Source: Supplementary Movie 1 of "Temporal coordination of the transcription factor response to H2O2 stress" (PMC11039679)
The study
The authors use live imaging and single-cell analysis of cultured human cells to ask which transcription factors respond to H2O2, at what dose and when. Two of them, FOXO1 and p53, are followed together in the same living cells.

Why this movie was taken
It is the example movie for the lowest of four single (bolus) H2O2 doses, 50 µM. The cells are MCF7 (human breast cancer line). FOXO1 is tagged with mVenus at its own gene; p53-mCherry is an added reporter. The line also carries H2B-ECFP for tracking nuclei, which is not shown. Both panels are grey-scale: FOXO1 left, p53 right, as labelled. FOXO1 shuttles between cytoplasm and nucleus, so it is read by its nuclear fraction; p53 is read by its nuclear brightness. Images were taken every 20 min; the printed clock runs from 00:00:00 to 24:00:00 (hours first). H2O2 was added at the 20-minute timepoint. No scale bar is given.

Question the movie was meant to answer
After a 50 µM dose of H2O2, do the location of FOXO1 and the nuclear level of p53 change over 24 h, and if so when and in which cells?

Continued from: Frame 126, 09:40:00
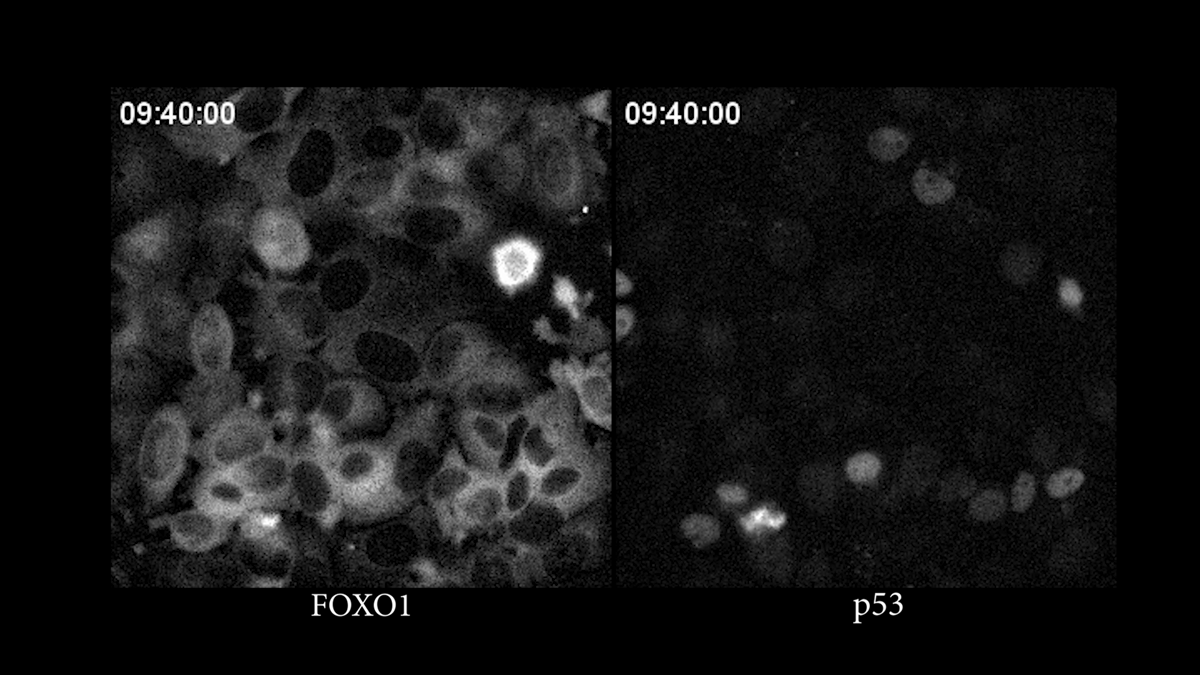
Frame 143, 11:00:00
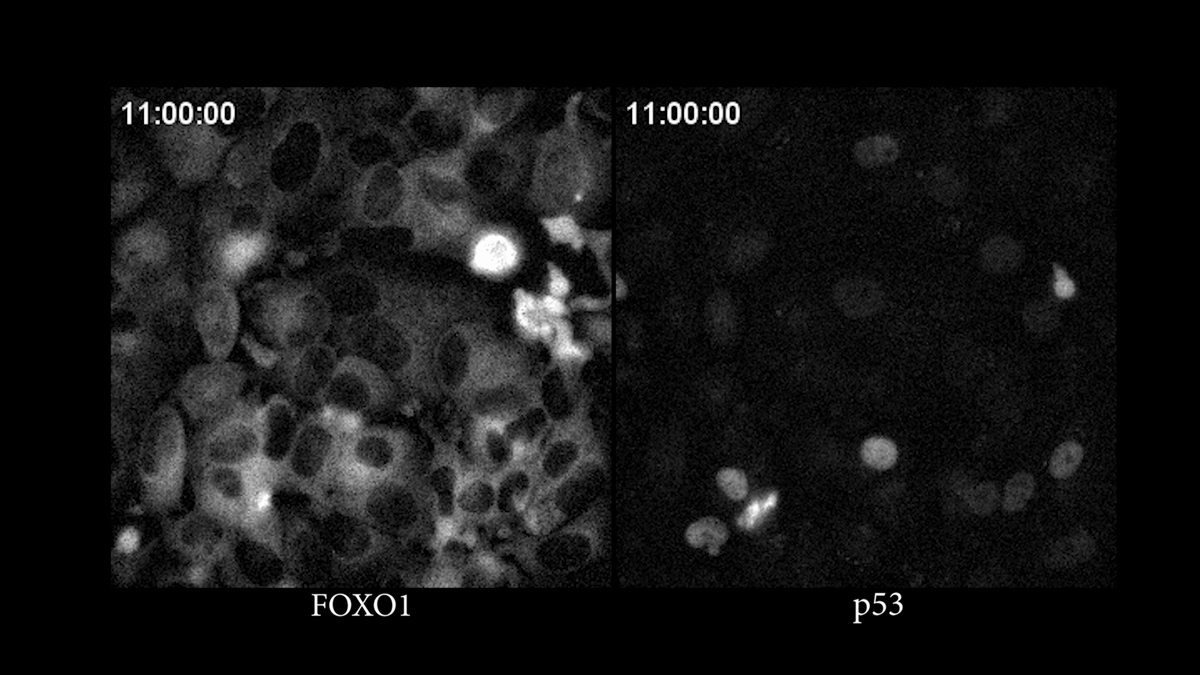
P53 is now on different schedules even in probable sisters. Of the two nuclei near the top that rose together, one has fallen to about a quarter of its peak by 11:00:00 while the other dims little, so MDM2 regains control at different rates despite shared ancestry. The lower-central nucleus keeps climbing beside FOXO1-rich cytoplasm, so sustained p53 still occurs without FOXO1 entry. The two lower-left nuclei, probably daughters of the delayed mitosis, have brightened further, and one has become notched. This fits lasting mitotic stress signalling, perhaps with missegregated chromosomes, although the shape alone cannot show that.

A cell at the right edge is contracting strongly. By 10:40:00 it is a bright body around a paler, FOXO1-excluding nucleus, and by 11:00:00 it bulges into ragged lobes. Blebbing by actomyosin or early apoptosis could cause this; no nuclear fragments are visible. A separate, compact body just above it is bright in both channels, so it may be a shrunken cell or debris rather than a nucleus.

The brightest rounded cell nearby still shows a dimmer nucleus, which favours contraction over mitosis. The upper-left rounded cell has not visibly divided. FOXO1 otherwise stays mainly cytoplasmic.

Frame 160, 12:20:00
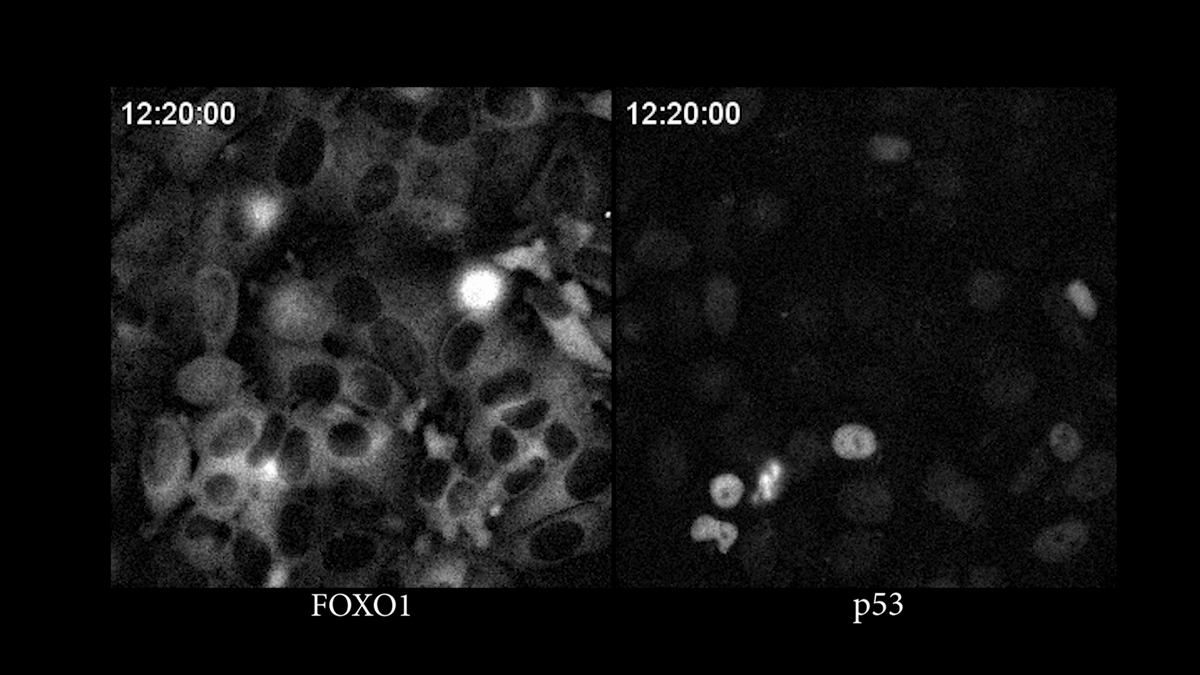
FOXO1 is beginning to lose its exclusion in the large flat central cell, the one carrying the nucleus that pulsed p53 early. Its second nucleus, black against the cytoplasm at 09:40:00, is now only about half as dark, while other nuclei nearby stay sharply excluded. Weaker AKT signalling or slower export would do this, though overlap with a neighbour is possible.

The p53 system still runs cell by cell. In the lower-right group, one nucleus and its neighbour have dimmed, while a larger nucleus just below them has become distinct since 11:40:00. FOXO1 outlined that nucleus darkly both before and after, so its p53 is probably rising. The lower-central nucleus has kept its p53, and the two presumed daughters at lower left remain p53-rich. The notched daughter has become deeply lobed, consistent with abnormal nuclear reassembly after mitotic delay, though fragmentation is possible.

The contracted right-edge cell is alive: by 11:40:00 part of its ragged mass has drawn out into a spindle-shaped cell with an intact nucleus, so it blebbed and re-spread.

Two bright rounded cells have not visibly divided; faint p53-channel signal tracks both, possibly FOXO1 bleed-through. FOXO1 elsewhere stays mainly cytoplasmic.

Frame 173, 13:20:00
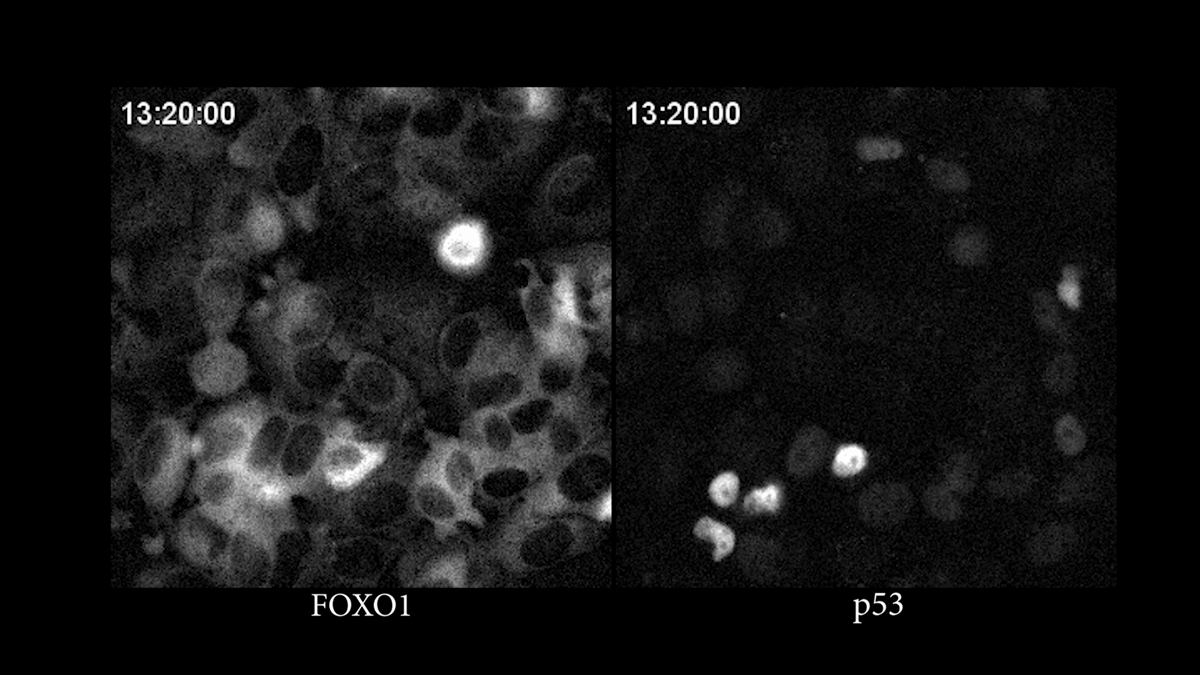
The p53-rich lower-central cell has abruptly contracted. Its nucleus had gained p53 without a dip since about 06:00:00, roughly tripling by 13:00:00, in spread cytoplasm; by 13:20:00 the nucleus is much smaller and brighter for p53, and the cytoplasm has pulled into a compact, FOXO1-bright body. Most of that last jump probably reflects concentration of existing protein. FOXO1 still favours the cytoplasm, so its nuclear brightening is not clear import. Sustained p53 followed by shrinkage could be early apoptosis, through PUMA or BAX, but retraction or rounding remains possible.

In the flat central cell, FOXO1 exclusion has now almost gone: the nucleus that pulsed p53 early was still black at 12:20:00 and is only slightly darker than its cytoplasm by 13:20:00, following its partner. Surrounding nuclei stay dark, so this is probably a slow shift of FOXO1 into both nuclei.

At lower right, the larger nucleus that had just become distinct dims after 12:40:00 although FOXO1 still outlines it, suggesting a brief, small pulse. The lobed presumed daughter remains one connected nucleus, favouring misshapen reassembly over fragmentation. The brightest rounded cell remains undivided, with a retained nucleus likely. FOXO1 elsewhere stays mainly cytoplasmic.

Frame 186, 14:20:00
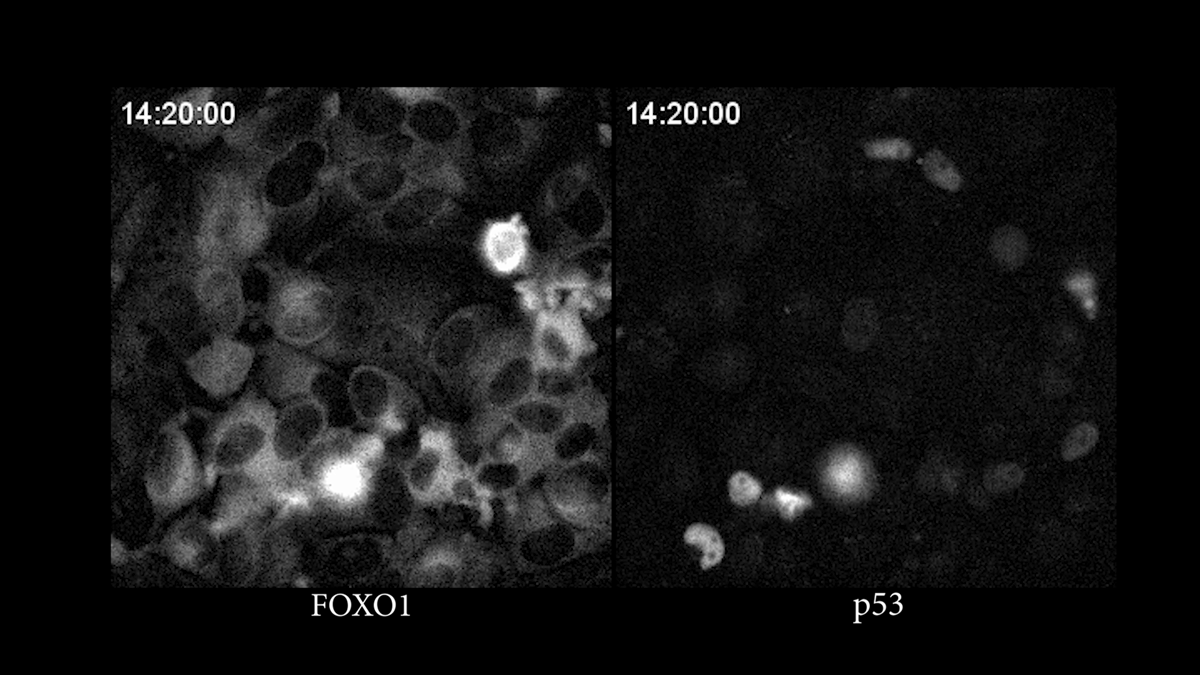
FOXO1 is now close to even across the flat central cell, and p53 is rising again in the nucleus there that pulsed early. From 13:40:00 to 14:20:00 p53 redraws it as a sharp oval, so it is in focus, yet FOXO1 shows hardly any dark counterpart. Here FOXO1 entry precedes a p53 rise, although one cell cannot link them causally.

A second p53 pulse also starts in one of the two top sisters: after two hours near background, it rises from about 13:00:00 and passes its first peak by 14:20:00, about five hours later. Its sister, never fully dark, brightens alongside it. This fits MDM2 feedback restarting while damage persists.

The p53-rich lower-central cell has rounded into a ball with saturated FOXO1 signal, so its FOXO1 can no longer be read. Its p53 blurs into a wide haze, probably because the cell has lifted out of focus. Apoptosis is possible, and mitosis is not excluded.

Both lower-left presumed daughters are at or near peak p53; the irregular bright body beside them is the clump present since before the dose, not a third daughter nucleus. The upper-left rounded cell has flattened again by 14:20:00 without clear division, so it was contraction or a failed mitosis.

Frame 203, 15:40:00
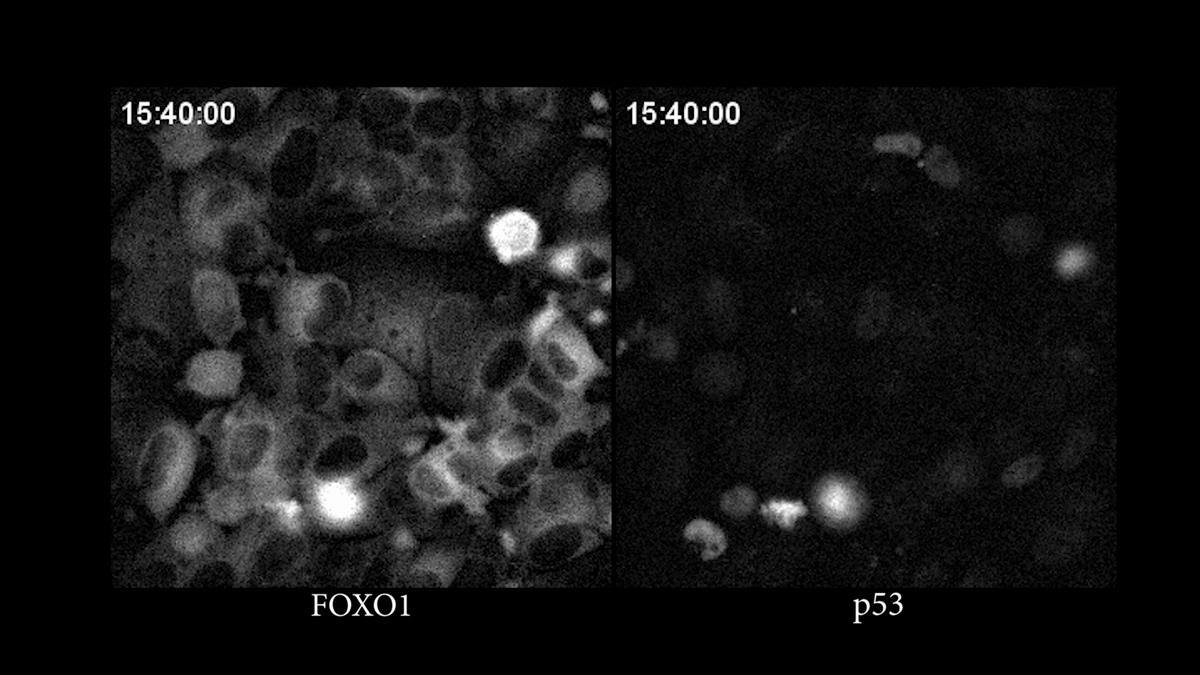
P53 is falling in several cells that carried it, while others keep it. In the lower-left pair, the round nucleus fades stepwise to a faint disc, yet its notched presumed sister dims less. The top nucleus that began a second pulse holds its peak to 15:00:00 and loses almost half by 15:40:00. A right-edge nucleus, probably the one that re-pulsed at 09:20:00, also loses most of its p53 while FOXO1 still outlines it darkly. MDM2-driven degradation is probably returning in all of these.

The flat central cell no longer excludes FOXO1: its p53-marked nucleus has FOXO1 about equal to the surrounding cytoplasm, while adjacent cells keep black nuclei.

The remaining brightest p53-channel signals sit in compact, FOXO1-rich bodies: the rounded lower-central cell, the old irregular clump now beside it, and the right-edge body. The brightest FOXO1 cell shows little p53 signal, so bleed-through alone cannot explain them. In each, the signal covers the whole body, so shrunken or dying cells and debris are plausible, and FOXO1 location cannot be read.

Other ragged cells reshape every 20 minutes while keeping nuclei visible and p53 low, suggesting active contraction and protrusion rather than death. The brightest rounded cell remains undivided.

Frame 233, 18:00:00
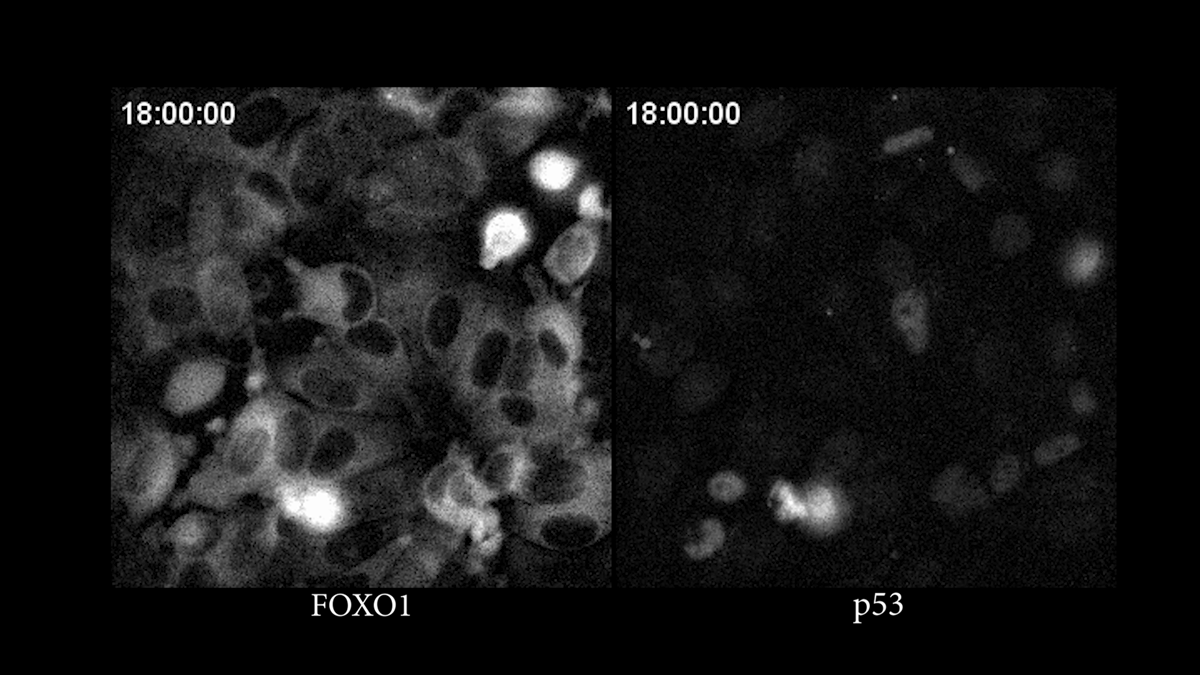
P53 is now rising in one central nucleus while older signals fade elsewhere. From about 16:40:00 to 18:00:00 it grows from barely visible to distinct, with dark nucleoli. It lies against the nucleus that pulsed earlier, which stays faint, so it is probably the neighbour that stayed p53-poor before. Both sit where FOXO1 has become even, and neither has a dark counterpart, so FOXO1 has probably stayed partly nuclear there. At lower left, both presumed daughters reach a low near 17:00:00, the notched one later than its sister.

Near the top, a cell divides quickly: its FOXO1-dark nucleus fades by 17:00:00 as nuclear envelope breakdown would cause, it is a ball at 17:20:00, and two small balls replace it at 17:40:00. Some cells therefore still complete mitosis within about an hour.

The right-edge p53-rich body moves with a living cell but does not match that cell's FOXO1-dark nucleus. It overlies the cytoplasm or rim as a hazy, FOXO1-bright spot, so it is more likely an attached shrunken cell or debris.

Another upper-right cell rounded by 17:00:00 and became intensely FOXO1-bright by 17:40:00, with little p53, suggesting mitotic entry or contraction. FOXO1 elsewhere stays mainly cytoplasmic.

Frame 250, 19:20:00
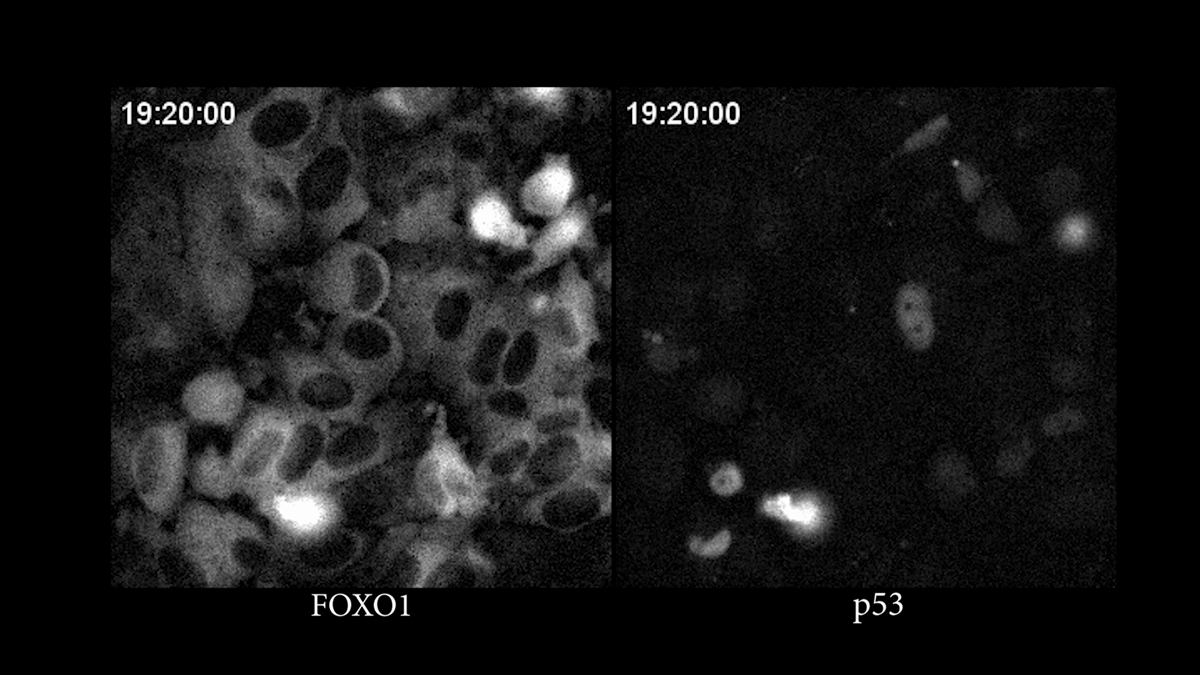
Repeated p53 pulses are now visible. One of the top sisters, which peaked near 09:20:00 and 14:20:00, rises again from about 18:00:00 to a clear oval at 19:20:00, so its peaks are about five hours apart. Both lower-left presumed daughters have also recovered, brightening together from their low near 17:00:00; the notched one has narrowed to a crescent, so concentration adds to its signal. In MCF7 cells with DNA breaks, p53 rises in such repeated pulses [PMC3906995], but proliferating cells also pulse spontaneously, so this need not report peroxide damage.

The central nucleus is still accumulating p53, as a smooth oval with two clear nucleoli. FOXO1 shows no matching dark oval even as neighbours exclude it sharply, which fits the even FOXO1 in this flat cell, though overlap remains possible. To its right, a nucleus becomes FOXO1-dark by 18:40:00, suggesting export or a change in cell height.

The lower-central p53-rich bodies part briefly, then overlap again. Lower-right p53 is fading.

The upper-right rounded cells repeatedly relax and contract, and a darker nucleus appears in one at 18:20:00 and another at 19:00:00. This favours reversible contraction over mitosis, although tracking is uncertain.

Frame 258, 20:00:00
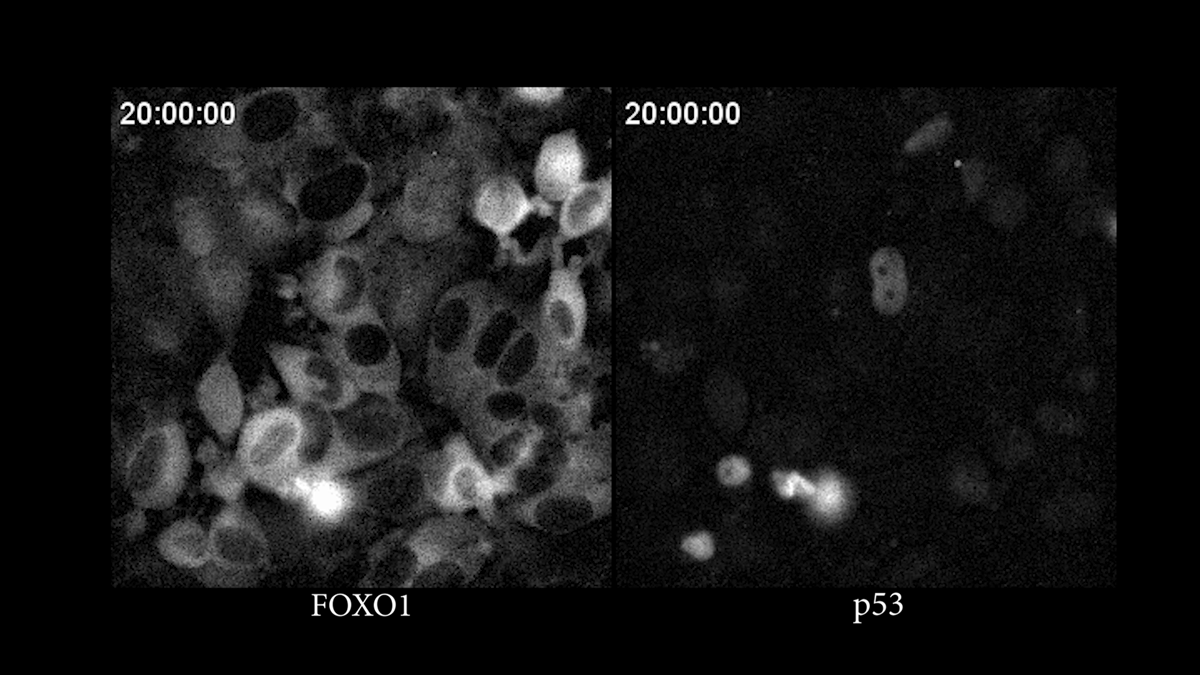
The central cell is now holding p53 high rather than clearly adding more: its nucleus stays about equally bright while gaining a slight waist, so synthesis and MDM2-driven loss may be nearing balance. By 20:00:00 the FOXO1-excluding group beside it has a clearer border that appears to leave this nucleus outside, yet FOXO1 still shows no dark oval there. That weakens the overlap explanation and favours genuinely even FOXO1 in this cell, perhaps from weaker AKT control.

At lower left, the p53-rich crescent nucleus contracts into a small rounded body, so its persistent brightness may partly be concentration. The lower-central p53-rich bodies resolve into a twisted one and a round one, with no clear break-up. The right-edge p53 body reaches the field border, so its loss is movement, not degradation.

The upper-right contracted cells relax again, one revealing a FOXO1-dark nucleus. Another cell, left of centre, retracts to a point as its smooth nucleus becomes indented, probably under cytoskeletal force. Most other cells keep FOXO1 cytoplasmic and p53 low.

